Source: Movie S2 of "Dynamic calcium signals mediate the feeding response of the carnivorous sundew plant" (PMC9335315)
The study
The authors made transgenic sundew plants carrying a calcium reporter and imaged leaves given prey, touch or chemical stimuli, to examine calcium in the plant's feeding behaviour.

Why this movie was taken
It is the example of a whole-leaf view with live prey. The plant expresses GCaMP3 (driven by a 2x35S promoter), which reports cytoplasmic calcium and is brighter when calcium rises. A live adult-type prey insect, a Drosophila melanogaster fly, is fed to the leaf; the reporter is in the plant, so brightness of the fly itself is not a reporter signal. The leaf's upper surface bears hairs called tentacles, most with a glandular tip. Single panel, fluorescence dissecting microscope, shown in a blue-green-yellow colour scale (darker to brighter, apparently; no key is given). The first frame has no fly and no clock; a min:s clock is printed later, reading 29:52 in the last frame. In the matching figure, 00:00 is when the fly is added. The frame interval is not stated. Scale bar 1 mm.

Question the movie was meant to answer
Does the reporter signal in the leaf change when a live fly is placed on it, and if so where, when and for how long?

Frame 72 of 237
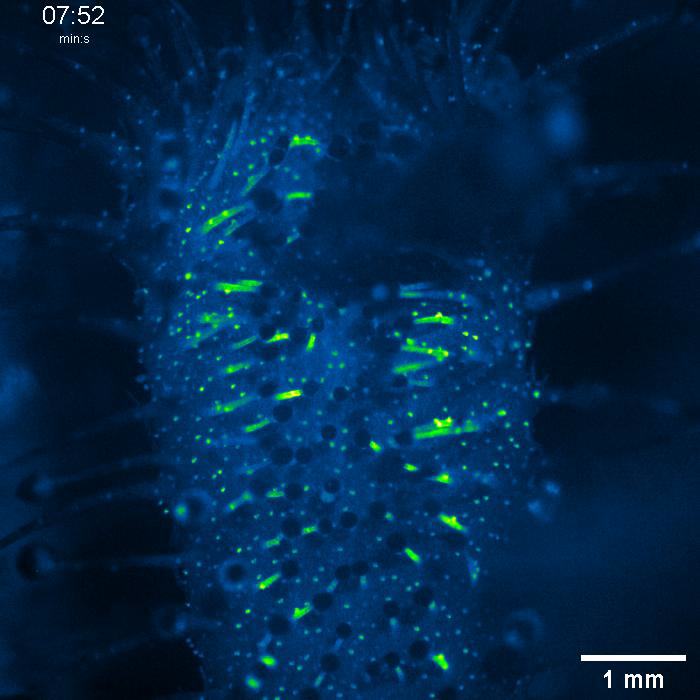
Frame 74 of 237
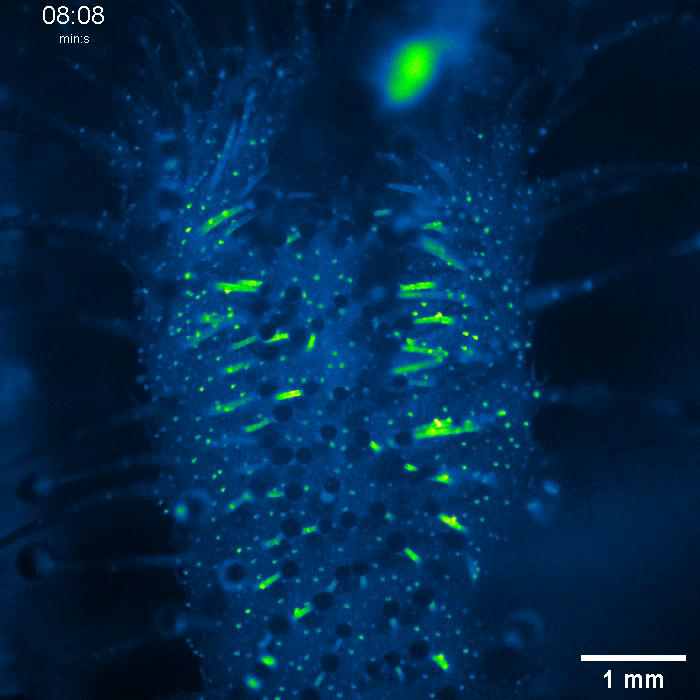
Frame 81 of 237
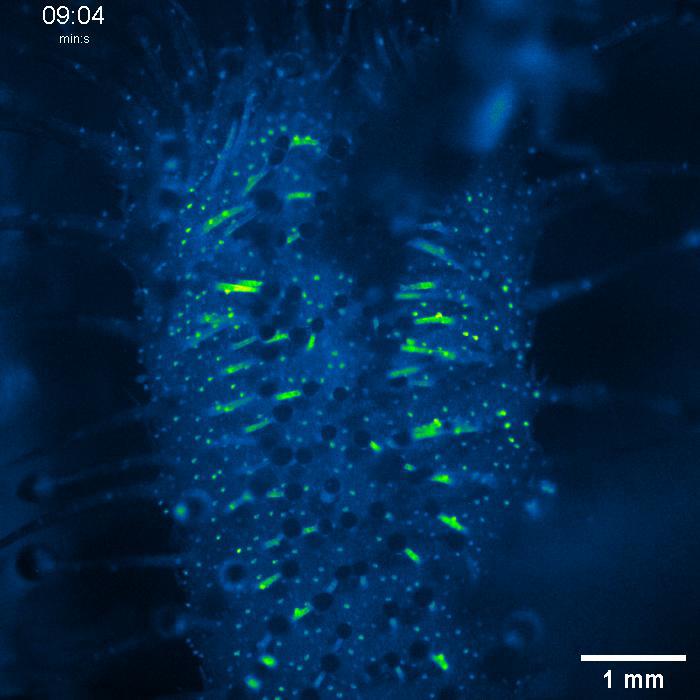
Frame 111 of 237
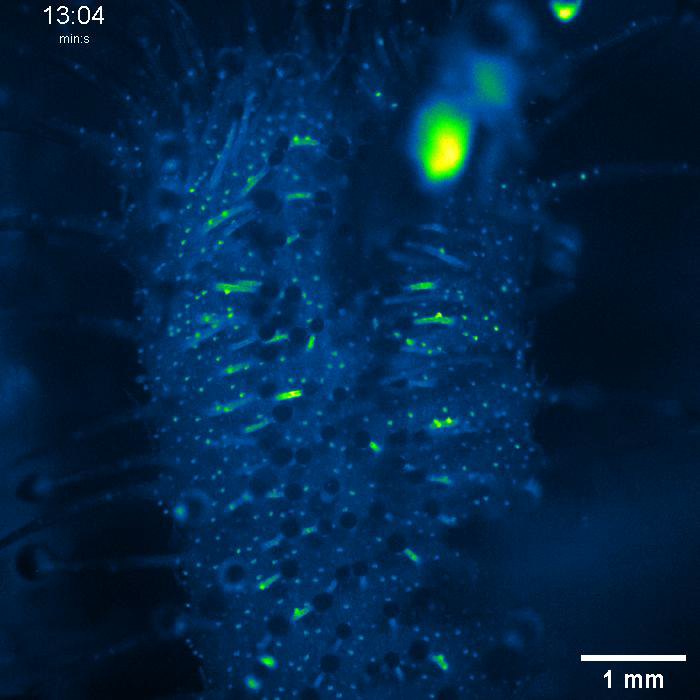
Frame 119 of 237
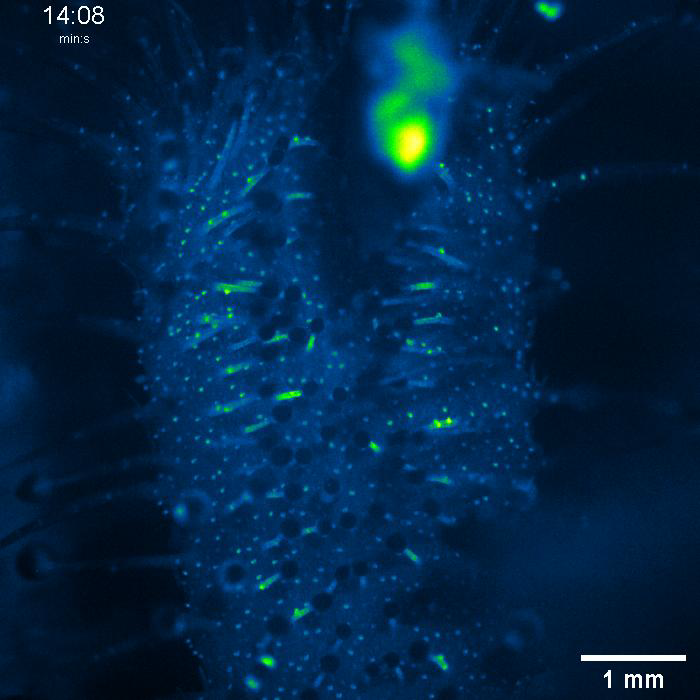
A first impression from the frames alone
A stalk calcium jump precedes the only clear tentacle bend by about 90 s. At 7:28 this stalk brightens abruptly, strongest at the base, and inward creep starts from about 8:56. The base is also where it later folds. The order and place suit calcium being upstream of bending. It is one case, the fly touches the tentacle, and causation is not shown.

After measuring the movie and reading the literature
Sundew hair lights up, then starts folding
In one outer hair of one sundew leaf the calcium reporter flashed, brightest at the base, and about 25 to 70 seconds later the hair was folding inward, but most other hairs that brightened on that leaf did not visibly move, so the flash is not shown to cause the fold.

A sundew catches prey by bending sticky hairs, called tentacles, inward. In this movie one outspread tentacle on the right margin brightens and later folds. The limits come first: this is one tentacle (1 of 1 measurable), its head lies outside the picture until frame 80, and no calcium block was applied to any tentacle. Cause is therefore untested.

The brightening is real. Between 7:20 and 7:28 the stalk base more than doubled on the display scale, from 39 to 95, while background and distant leaf stayed flat. A bright dot on the stalk kept its position and width, so tilt into focus is unlikely. The signal is a one-frame spike falling to a plateau of about 54. A slow rise of the shaft had already occurred without bending, and may be refocusing.

The stated lag needs correcting. The first reader's 8:56 is when the head enters the picture. The stalk dot is displaced from 8:40, and the neck may creep inward from 7:52-8:08. The lag is about 25-72 s, or less if the unseen head moved earlier. 'Only clear bend' is too strong, since up to three blurred tentacles nearby also shift or vanish.

The fold is probably active. Movement begins before a fly leg is visible on the neck and continues after it has gone. An earlier pull on the unseen head cannot be excluded.

Order and place suit calcium being upstream, but a rise alone does not seem enough. Of 53 other brightening spots, 51 shifted no more than 1.4 px, while the same test detects the focal tentacle. Most are short hairs seen near end-on, so they are not matched controls. In Movie S7, margin stalks brighten several-fold under hard touch; over the next 72 s four measured tips shift about 1.3 px or less and one about 2.4 px, so that test is not clean. The jump-then-bend sequence appears in 0 of 4 other reporter movies, three of which could not show it. A common trigger, such as an action potential, could cause both events.

The source paper says generally that calcium changes precede leaf movements, and that probe-bent tentacles light up along the stalk or near the base. Its figure of this leaf skips this interval, and it times no tentacle's bend. Response times of tens of seconds are known in other sundews. What is left as new is one timed example, useful mainly for designing paired recordings of stalk calcium and head angle.

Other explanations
1. Common cause: contact or an action potential produces both spike and bend without the calcium rise driving the bend. About 0.45 as the causal account. For: electrical signals are reported to precede tentacle movement; 51 of 53 spots rise without clear shift. Against: lanthanum slowed leaf-blade inflection, but that is the blade, not a tentacle. Not testable here.
2. Passive pulling by the fly as main cause of motion: about 0.2. For: a leg lies on the neck at frames 83-88 and crosses the tentacle at 92 and 104-108; a leg is nearby at frame 78. Against: motion precedes visible leg contact and continues after the leg has gone. A pull on the unseen head cannot be excluded.
3. Deflection by the fly first, calcium second: about 0.3 as the trigger of the spike; it fits S5. The base dot is not displaced at frame 69, but it lies near the hinge and is insensitive to small head movement. This is compatible with the best explanation.
4. Stalk tilting into focus: about 0.05 for the jump (dot position and width unchanged); plausible for the slow earlier drift.
5. Lamp, display or splice artefact: under 0.02. Leaf and background are flat at frame 69; the only break is the black frames 11-12. Stray light from the fly is unlikely because the spike follows the stalk outline.
The figures overlap because 1 concerns the cause of bending and 2-3 concern motion and trigger.

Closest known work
Nearest, opened: PMC9335315 (source). Same: this leaf and reporter, stalk and base rises, general statement that calcium precedes leaf movements. Left as new: only the timing of one tentacle's spike against its own fold. PMC9740574 (opened, selected passages): response times in D. allantostigma and D. rotundifolia, 9-51 s under electrical stimulation, so tens of seconds is ordinary; no tentacle calcium in the passages read. Abstract only: PMC9663552, Mimosa, simultaneous calcium and electrical recording with pharmacology, a real causal test in another plant; PMC10181276, D. capensis electrical signals; PMC8857258, Venus flytrap trigger-hair calcium and action potential.

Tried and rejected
First base measurement was misplaced by the 20-px label strip of the frame viewer; redone. Neck contours are confounded by brightness and used only as an early bound. Tracking of the non-bending upper neighbour jumped between dots and the fly: no usable control. Shift tests failed on a function argument in S2 and S7; redone for S2 as whole-pixel shifts and replaced in S7 by tip centroids. S7 tips, frame 4 to 24: right horizontal tip 0.9 px, lower-right tip about 1.3 px, a second lower-right stalk about 2.4 px, left tips about 0.1 and 1.2 px; a bottom window with several hairs wandered about 10 px and is unusable. The 2.4 px shift may be a small bend, so S7 is not a clean negative. S5 head centroid moved about 13 px, but merges several heads and follows a probe release, so not used. Dot tracking after about frame 103 loses the dot. S1 has no reporter. No further calcium-in-Drosera paper found.

